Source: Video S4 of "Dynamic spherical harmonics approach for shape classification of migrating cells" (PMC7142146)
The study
The authors test ways of describing 3D cell shape over time, using simulated cells and T cells imaged by intravital two-photon microscopy in mouse lymph node, salivary gland and skin.

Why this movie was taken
It is an example of the skin recordings. T cells from GFP+ or dsRed+ donor mice were transferred to recipient mice, which were then infected with a virus to generate memory T cells. The T cells are shown in red (probably dsRed; not stated for this movie). Single panel, deconvolved 3D volume in perspective view, 15 fps. By the legend, the volume signal is shown first, changes gradually to opaque computer-reconstructed surfaces by halfway, the surfaces then become partly transparent, and the view finally resets to the starting volume. Skin frames were taken 60 s apart; the small printed clock seems to end at 0:01:00.000, which does not fit this, so total duration is unsure. Scale bar 20 µm.

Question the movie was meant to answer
What shapes do T cells have in skin, and how do shape and position change over time?

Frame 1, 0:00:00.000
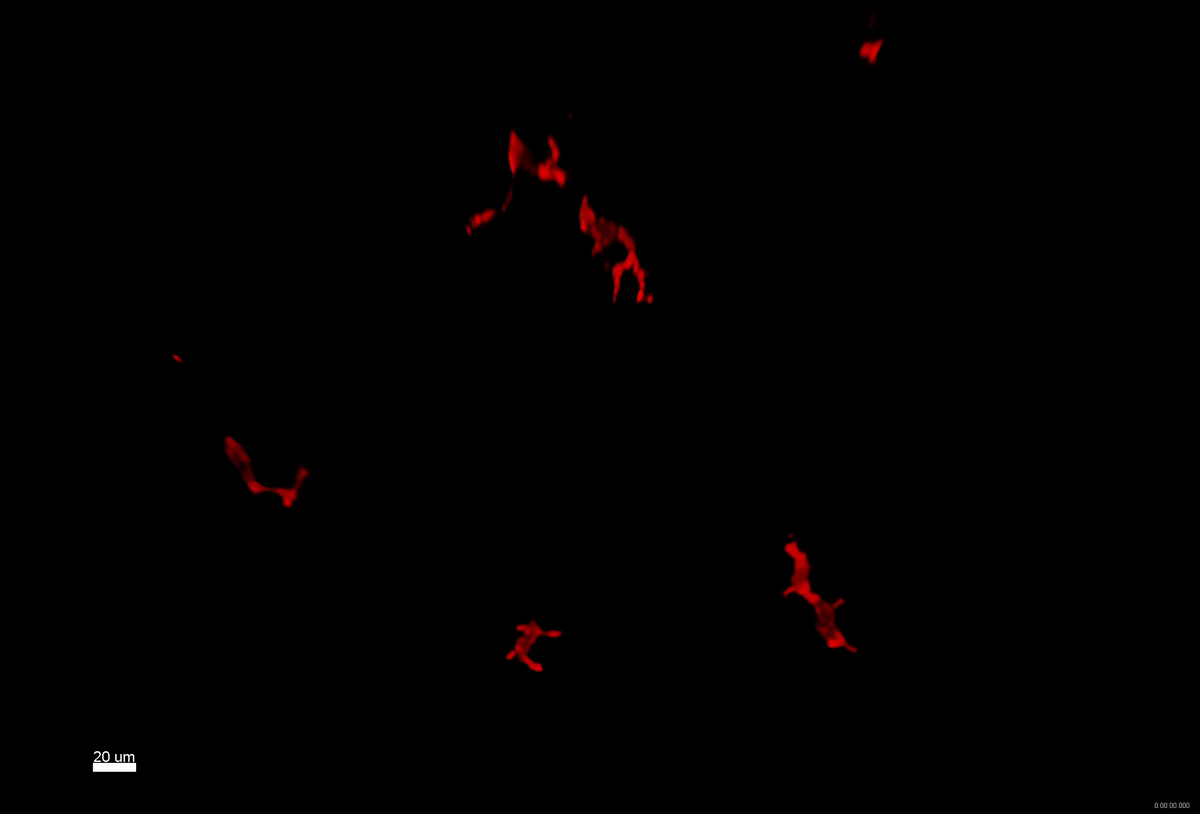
These are transferred T cells, probably virus-induced memory cells carrying dsRed, lodged in the skin of a living mouse. The fluorescent protein fills the cytoplasm, so the signal traces each cell's outline, while the keratinocytes, collagen and vessels around them are unlabelled and appear empty. In other work, T cells move by pushing out actin-rich protrusions at the front and contracting actomyosin at the rear. In virus-experienced skin, resident memory CD8 T cells sit largely in the epidermis, where they squeeze between tightly joined keratinocytes, become dendritic and crawl slowly, probing for infected cells. The recording asks how such shapes and positions change from minute to minute.

At the start the T cells are sparse and strongly branched rather than round. The compact cell at the lower centre spans roughly 25 µm and extends several short arms from a small body, while the cell on the left is stretched into a bent chain of thicker parts joined by a thin neck, as expected if it is threading through narrow gaps. The two longest structures reach about 60 µm and may each be two touching cells. The forked processes suggest that cells are exploring several paths at once, but a single frame cannot show which arms are advancing or retracting.

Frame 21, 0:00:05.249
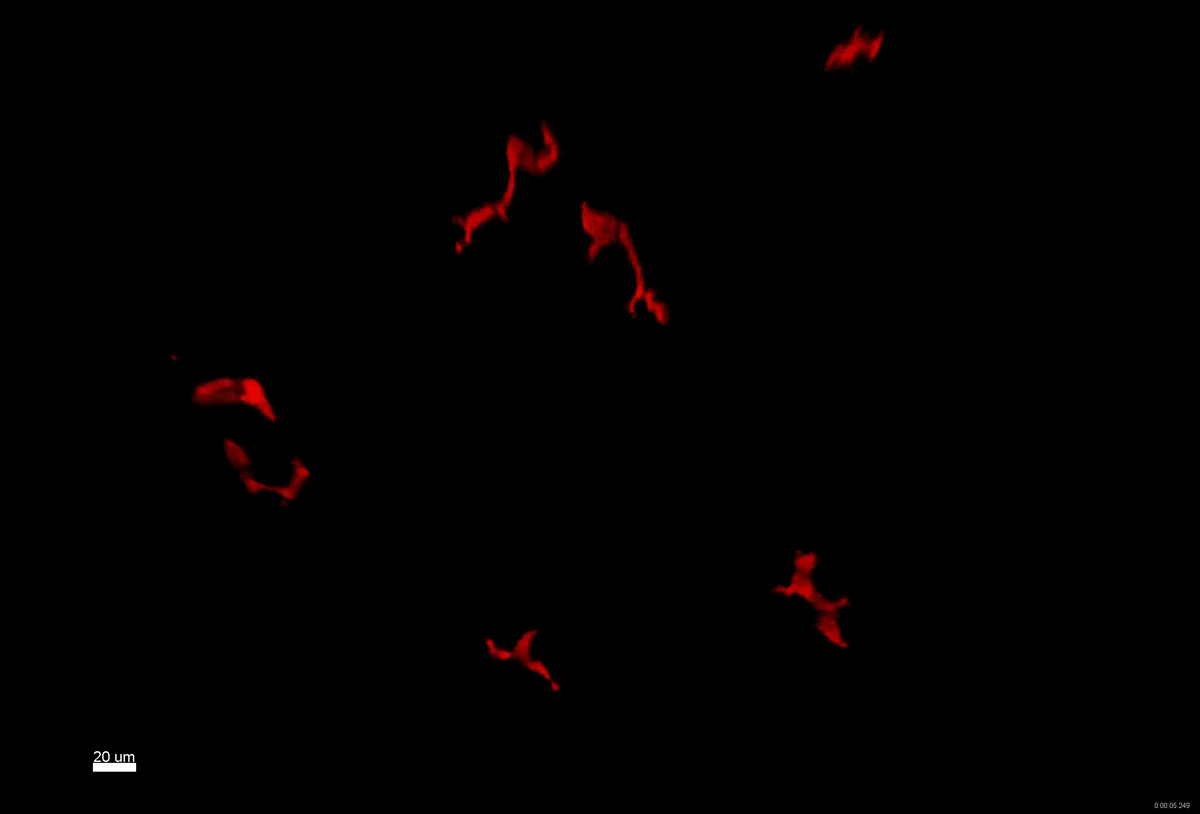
The T cells are remodelling their arms faster than they relocate: most bodies stay put while processes extend and retract, consistent with probing between neighbouring skin cells. The compact lower cell withdraws several short arms, then becomes a three-armed Y with a longer lower process. The right-hand upper cell loses one prong of its fork and lengthens the other into a thin process with a new forked tip. Local actin growth and actomyosin retraction probably drive this. In the adjacent upper structure, the faint neck becomes continuous and the far segment enlarges, which favours one stretched cell over two and suggests cytoplasm moving into the arm.

One cell behaves differently. Beside the nearly unchanged U-shaped cell, signal first appears around its right arm, then above it, and grows into a broad, elongated cell shifting left. It probably crawled into the imaged volume from another depth and past its neighbour; its sudden appearance does not indicate division. The top-right cell also enlarges, by spreading or by entering the volume.

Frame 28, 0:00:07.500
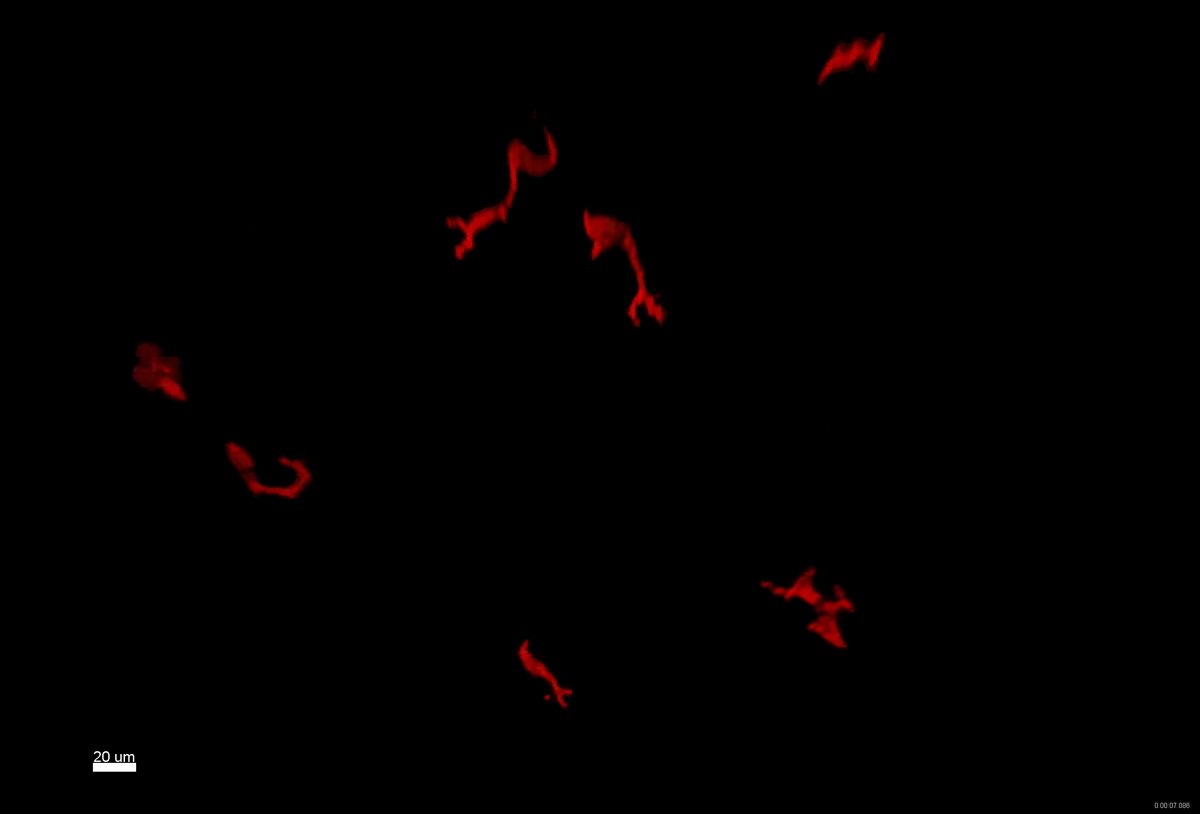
The T cells now show two ways of moving. The newcomer keeps crawling away from the U-shaped cell, by about 35 µm, far more than any neighbour. It first narrows into two lobes, then spreads into a broad, dim, lobed front with a brighter, tapered part behind. That fits a protruding front and a contracting rear, though the dimming may also mean it is moving to another depth.

The three-armed lower cell resolves its Y into a direction. It withdraws the side arm first, then its body shifts about 10 µm along the long lower process, whose tip splits into new short branches. Probably one actin-rich protrusion won out and the rear contracted behind it, so probing can turn into slow travel.

The other cells mostly probe in place. The U-shaped cell thickens its thin middle and curls its right arm inward, while the lower right cell shrinks its upper lobe and extends a thin side arm. The two long upper cells hold their bodies and reshape their forked tips.

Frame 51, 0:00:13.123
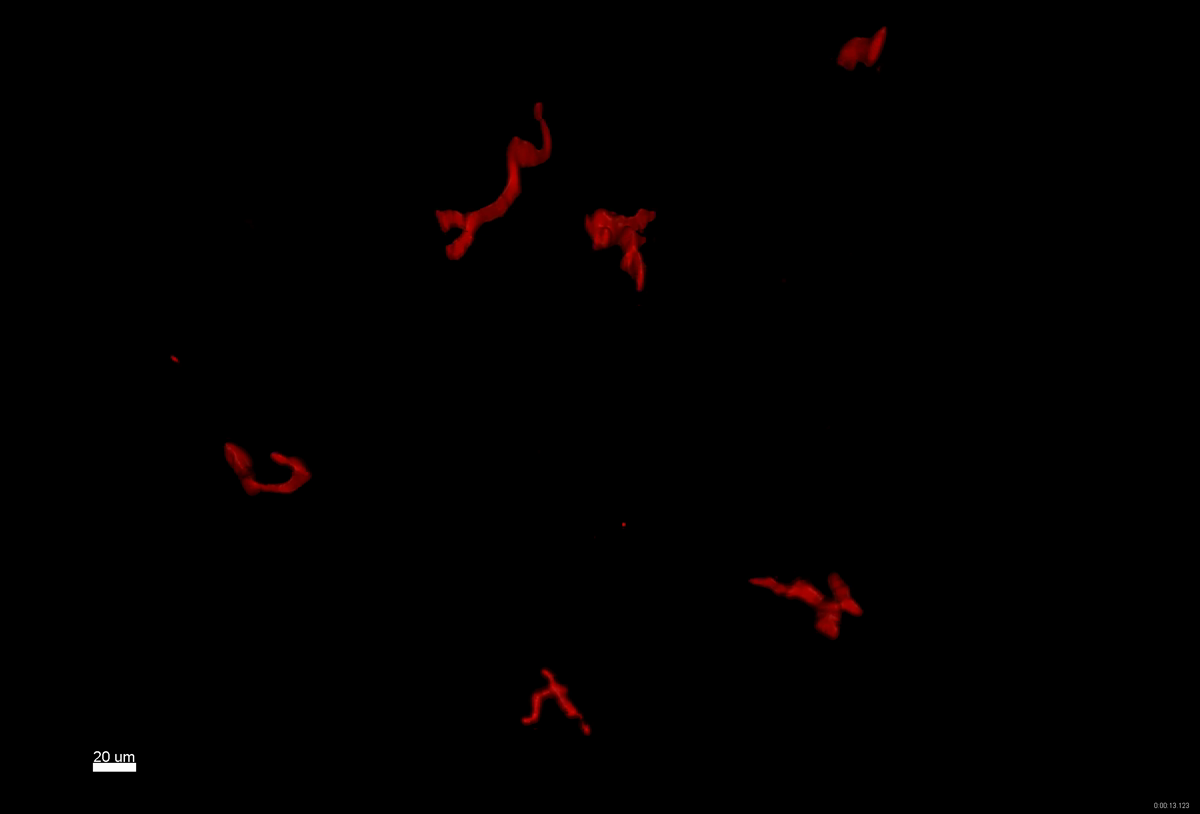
The T cells keep choosing between competing arms, and here withdrawing an arm matters as much as growing one. The right-hand upper cell pulls its forked process back by about 15 µm while extending a new side arm from near its body. Its body barely moves, so this is a change of probing direction rather than travel. Local actomyosin contraction probably empties the old arm as actin builds the new one.

The small lower cell keeps travelling: it sprouts side branches, then draws in its rear while its leading tip advances roughly 15 µm. It ends with two long arms diverging from a short rear stub, so its direction is contested again.

The crawling newcomer moves a further 40 µm or so from the U-shaped cell in only three recorded images, breaks into separate patches, then disappears from one image to the next. It probably left the imaged volume; the abrupt loss alone does not show death, and the small speck near its path was there before it arrived, so it is not a remnant.

The long upper cell's neck now looks thicker, supporting one continuous cell, though surface rendering may exaggerate the thickening. The U-shaped cell holds its body, briefly shortening and re-extending its right arm.

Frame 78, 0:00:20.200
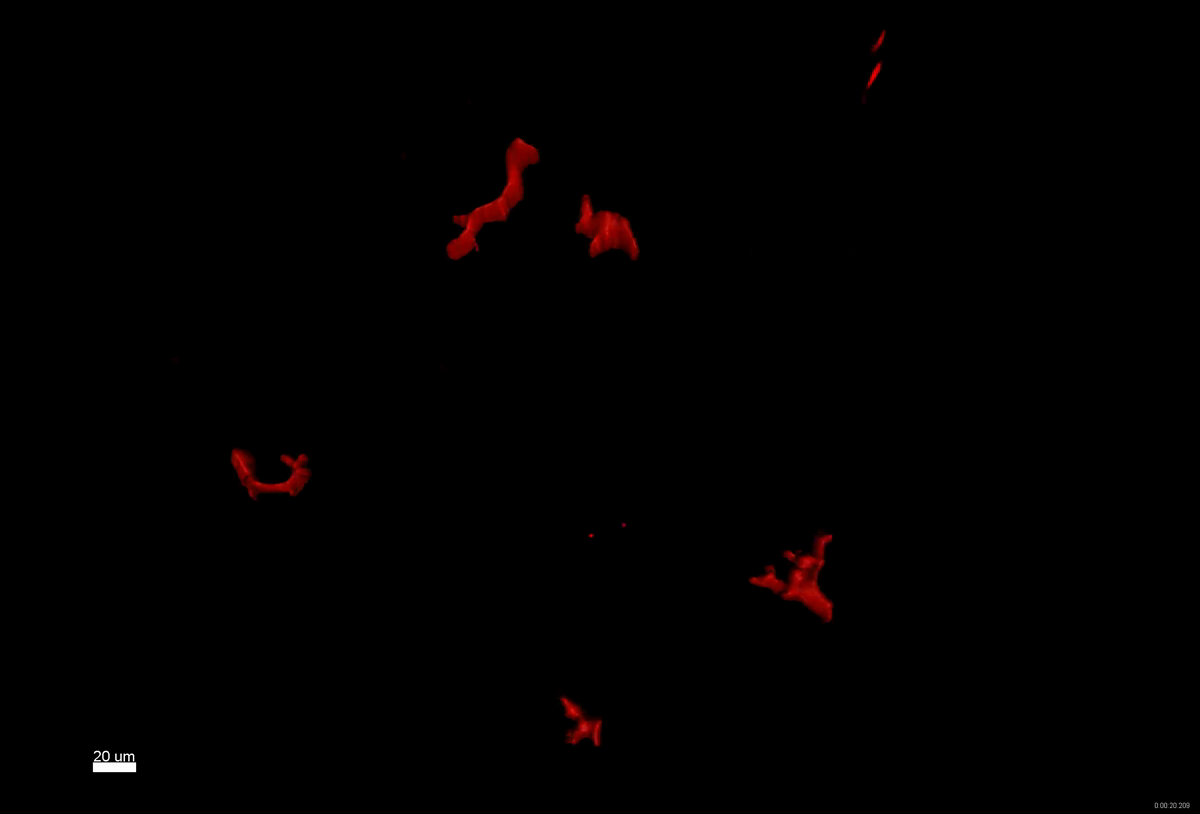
The T cells mostly pull arms in during this interval, and two that held long processes become more compact without travelling far. The long upper cell withdraws its hooked upper process by roughly 20 µm. At its opposite end the lower prong shortens, then regrows as a blunt lobe while its rival shrinks to a stub, so a withdrawn direction can be chosen again. The cell beside it first stretches its lower arm and sprouts a side arm, then abruptly retracts both. Fast retraction after slow extension fits actomyosin pulling in an arm that lost its adhesions or met no open path, though neither is labelled.

The small lower cell settles its contested direction: it withdraws the losing arm, becomes a spindle, then draws in its rear by about 15 µm. The lower right cell pulls in its outer lobes, shifts its body and extends a new upward arm.

The top-right cell shrinks to a thin sliver, as if most of it has left the volume, while a second sliver appears just beneath it and slowly lengthens. The second may be another arm of the same cell or a different cell entering; this is not evidence of division. The U-shaped cell holds its body and only reshapes its right tip.

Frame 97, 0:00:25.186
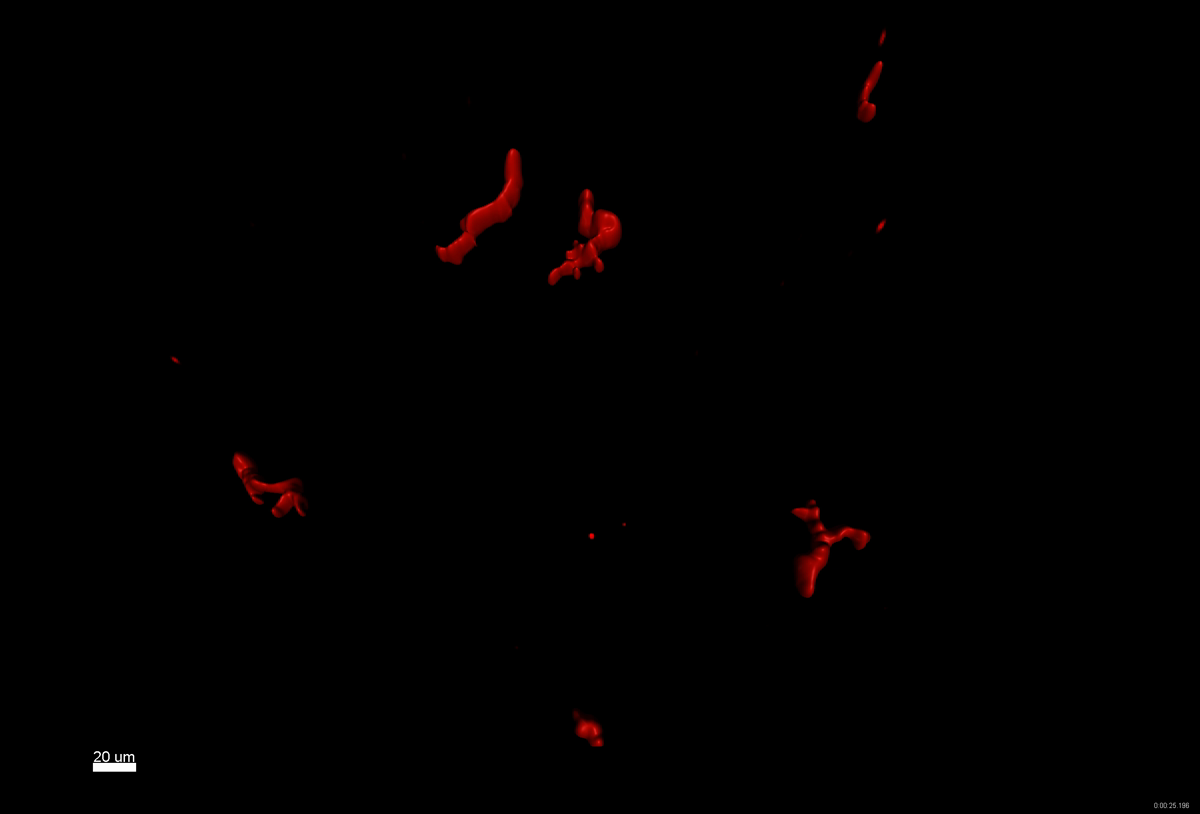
The T cells turn arm choice into new polarity, and withdrawal of the losing arm accompanies each change. The lower right cell retracts its left-pointing arm, then shifts its body and rear by 10–15 µm along the upward arm it had begun. That front splits into two diverging branches, so the direction is contested again, probably at a fork between skin cells.

The U-shaped cell finally abandons its long-held shape: it withdraws the upturned right arm as a forked arm grows from the opposite side of the same end. The cell beside the long one recovers from its retraction, pulling in its right flank and pushing a knobby arm about 20 µm the other way. The long cell barely moves.

The small lower cell shrinks from its rear while its leading margin stays cut off along one fixed line, so it is probably crawling out of the imaged volume rather than rounding up or pausing. The sliver beneath the top-right cell lengthens and gains a bulbous end, while the original sliver above stays thin; the lower piece is extending or entering the volume.

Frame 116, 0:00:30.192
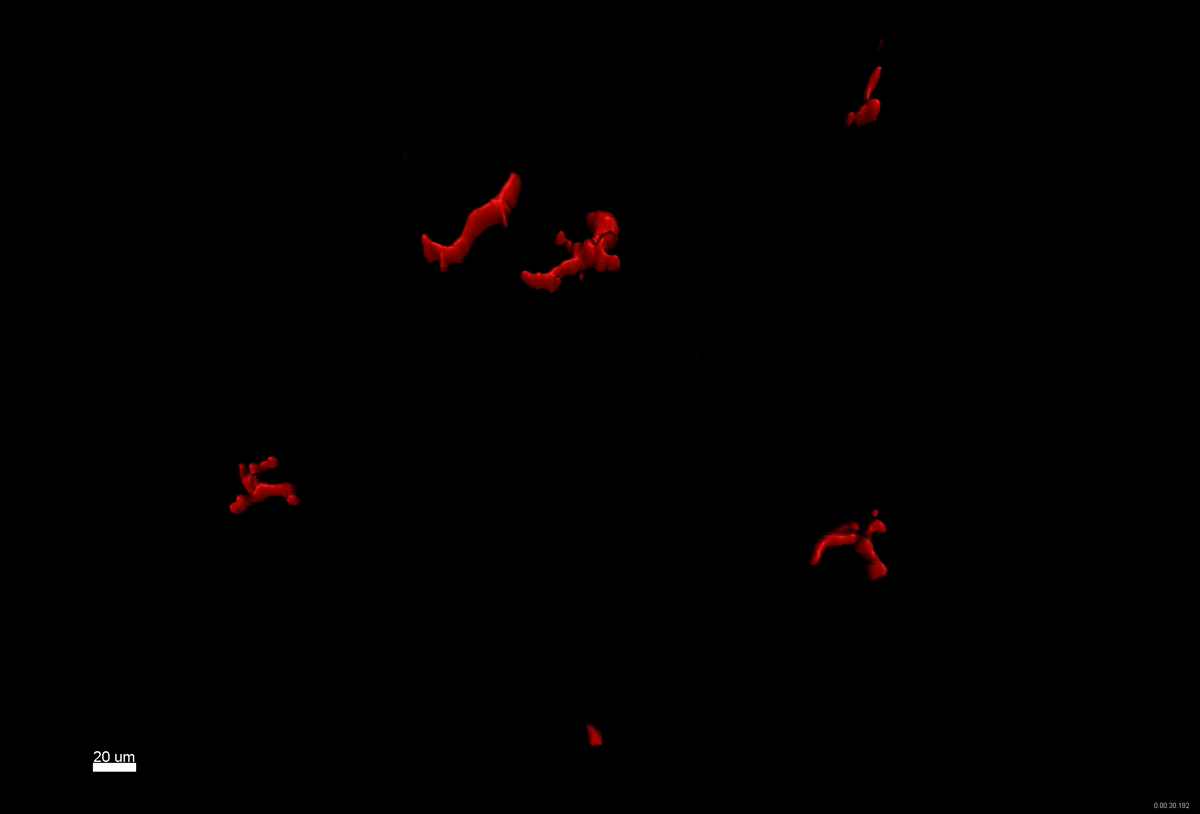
The T cells again turn arm competition into direction. The lower right cell resolves its fork: the upper-left branch shrinks first, then the right branch bends downward and thickens while the old rear thins and draws in by roughly 15 µm. This suggests cytoplasm is flowing into the winning arm, probably pushed by rear contraction. A short upward knob then grows from the shoulder of that arm, so probing resumes at once.

The cell beside the long one withdraws its upper prong into the body and advances its lower-left arm by about 15 µm, continuing the direction it chose earlier while its rounded rear stays put. The long cell now creeps the same way, its upper end retracting by about 10 µm as its lower end re-forks. The U-shaped cell keeps its position but grows new arms at its left end, becoming multipolar.

At the top right, the lower piece's bulb enlarges and sprouts a lobe while the separate sliver above it fades out. Either one cell has moved wholly toward the bulb, or one cell has left as another came in. The small lower cell shrinks to a sliver against the same fixed margin, as expected if it is leaving the imaged volume.

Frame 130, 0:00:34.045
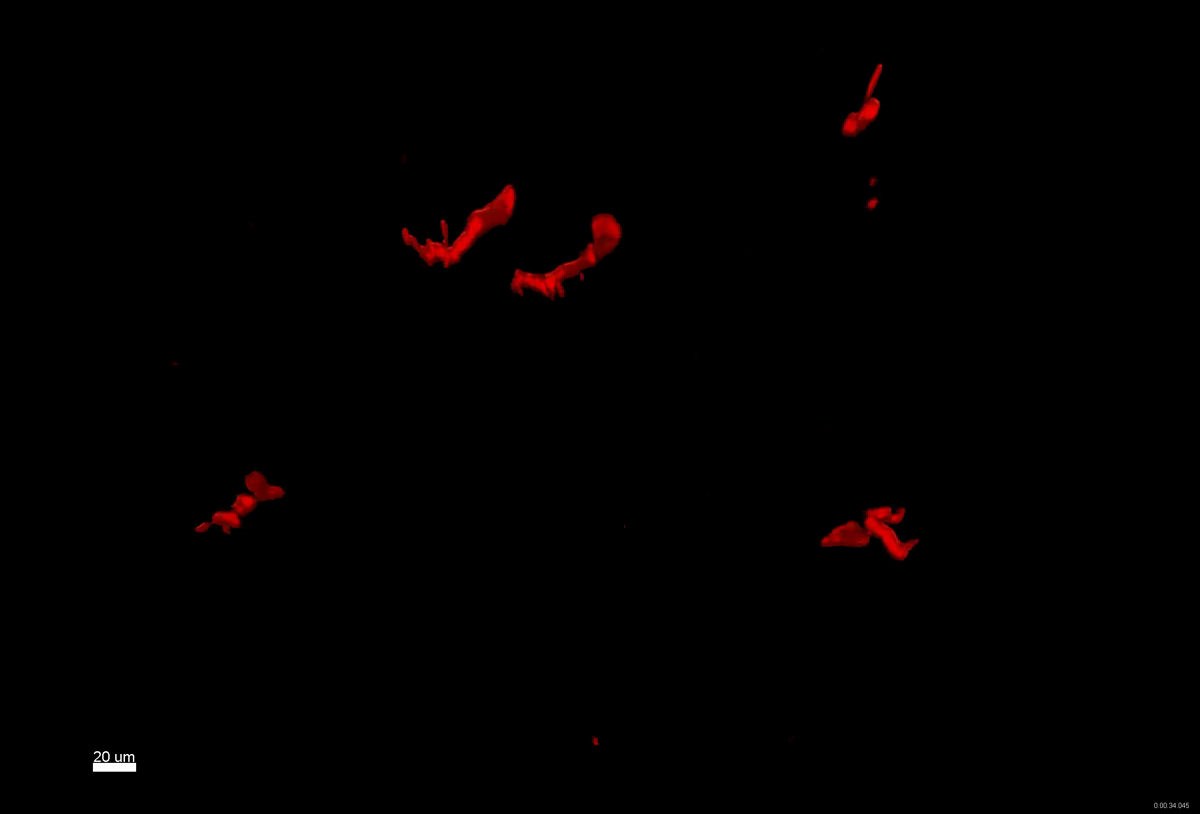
The T cells are simplifying from many-armed shapes into front-rear polarity. The cell beside the long one shows this best: it absorbs its right flank lobe first, then its opposite side arm, leaving a rounded rear joined by a narrow stalk to a branched front. Its front advances only about 5 µm, so losing rival arms contributes more than travel; rear contraction and front actin growth probably continue.

The U-shaped cell ends its multipolar phase, drawing in its upper arms while its lower-left end advances roughly 15 µm as a knobbly chain. The long cell keeps creeping the same way, its front sprouting thin new fingers as its rear retracts slightly.

The lower right cell's downward arm was only a temporary winner: its upper knob extends and bends down into a longer arm while the earlier one is withdrawn.

The small lower cell dwindles to a speck, again favouring exit. Two spots appear below the top-right cell, perhaps tips of another cell entering the volume.

